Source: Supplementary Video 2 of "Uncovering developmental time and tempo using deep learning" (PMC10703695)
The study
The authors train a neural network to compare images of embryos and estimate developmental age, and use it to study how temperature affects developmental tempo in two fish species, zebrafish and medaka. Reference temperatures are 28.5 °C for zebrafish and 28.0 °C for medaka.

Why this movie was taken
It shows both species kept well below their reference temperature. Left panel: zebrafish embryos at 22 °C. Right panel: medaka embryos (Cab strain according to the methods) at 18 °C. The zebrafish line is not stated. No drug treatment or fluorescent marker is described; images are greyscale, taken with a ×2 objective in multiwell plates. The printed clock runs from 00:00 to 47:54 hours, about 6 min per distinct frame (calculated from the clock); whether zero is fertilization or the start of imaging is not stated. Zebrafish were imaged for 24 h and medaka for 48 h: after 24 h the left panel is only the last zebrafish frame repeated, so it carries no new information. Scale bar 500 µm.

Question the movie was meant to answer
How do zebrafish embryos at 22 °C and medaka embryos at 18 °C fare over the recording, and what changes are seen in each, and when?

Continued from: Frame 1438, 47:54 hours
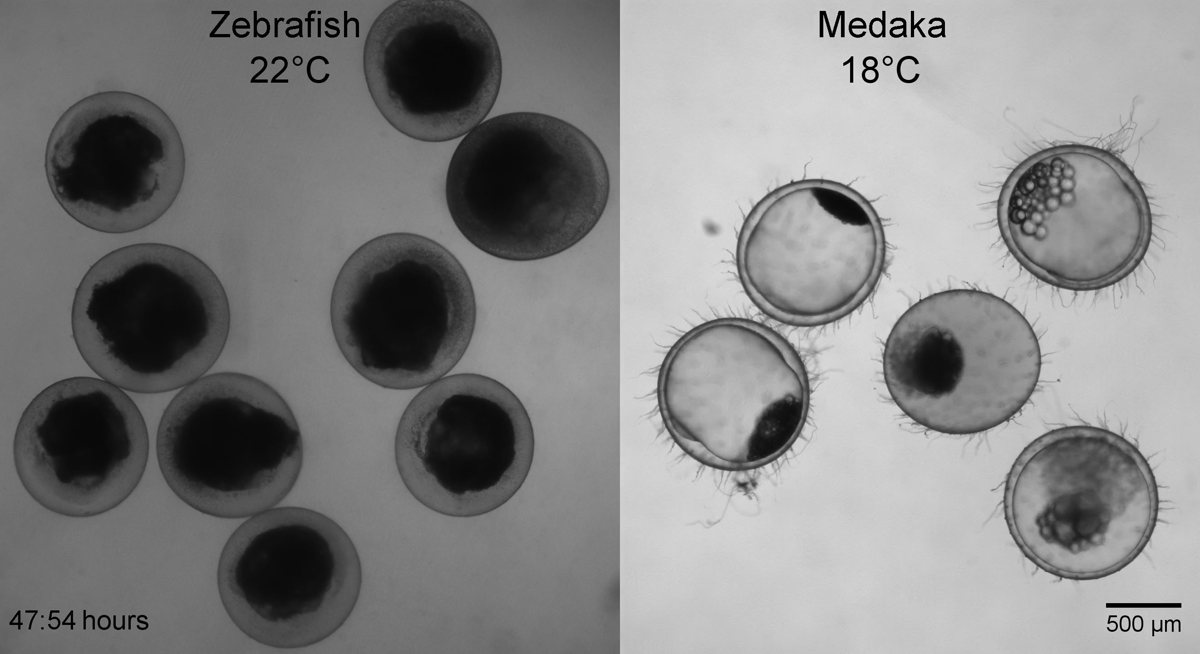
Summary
Both species cleave a cytoplasmic cap on a large yolk cell, then normally spread the blastoderm over the yolk by epiboly. The nine zebrafish at 22 °C begin near the two-cell stage, cleave about every half hour at first and form compact blastoderms by 06:00, three of them split into two masses. Spreading is under way by 12:06, but embryos seen from the side stall near mid-yolk. From about 14:48 tissue bulges and sheds; four eggs are opaque by 16:36, eight by 19:00 and all nine by 21:48, probably because ruptured yolk cells release precipitating proteins.

The medaka at 18 °C show cleaving caps within the first 02:30, while their oil, finely dispersed in four eggs, gathers toward the opposite pole by 06:00–12:00. The central egg's cap breaks up from about 17:00 and its yolk collapses at 23:24–23:30. The lower-right egg's cap fades and turns mottled between 20:12 and 22:06; its yolk stays intact, but it never moves afterwards. The other three turn slowly after about 34:00 and persistently from about 42:00–45:00; by 47:54 one has a pinched yolk and is turning unevenly, so surface contraction is probable. Clear epiboly never appears.

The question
The movie answers this partly. Survival is clear for zebrafish: early cleavage (00:00–06:00) is followed by loss of all nine between about 15:00 and 22:00 (frames 16:36, 19:00, 21:48). In medaka, cells cleave and oil polarises (by 06:00), one egg collapses (23:30), one probably loses its blastoderm (22:06), and three are probably alive and moving (47:54).

Stage and tempo are less clear, because views rotate, overlap and hide the blastoderm margin. The medaka may be developing very slowly or partly arrested. No reference-temperature siblings are shown. In another movie of this study, one untreated zebrafish among 16 siblings also had a split cap early, then pinched, ruptured and turned opaque at about 10:20–10:40 after fertilization, so this way of dying does not need cold. Cold therefore cannot be separated from clutch quality or handling, though loss of nine out of nine is far more than that. The different temperatures prevent a direct comparison of species tolerance.

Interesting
1. Zebrafish tissue sheds, bulges or pinches before the yolk darkens; the last embryo pinches for hours, then fails within about 12 minutes. Excess tension at the blastoderm margin, or weak adhesion dating from the split caps, could tear the yolk cell. A maternal MAPKAPK2 mutant constricts at its margin and bursts at half epiboly (PMC2652113). The sequence is fairly certain, the cause is not. Myosin and membrane reporters, mild myosin inhibition and siblings at 28.5 °C would test it.

2. Three medaka turn persistently late on, one completing a circuit in about five hours, while the ruptured egg and the mottled lower-right egg stay still beside them. Contraction waves starting at a particular stage could drive it, and movement may separate live eggs from dead ones whose yolk is still whole. I am moderately confident of contraction; buoyancy may contribute. Faster imaging with calcium or actin reporters, myosin inhibition and a viability stain on still eggs would test this.

3. Ruptured medaka yolk dims by only about 12%, whereas zebrafish yolk becomes opaque. Yolk proteins or chorion fluid may differ in how they keep proteins dissolved. The contrast is clear but rests on one medaka. Puncturing eggs of both species in matched salt solutions and measuring turbidity would test it.

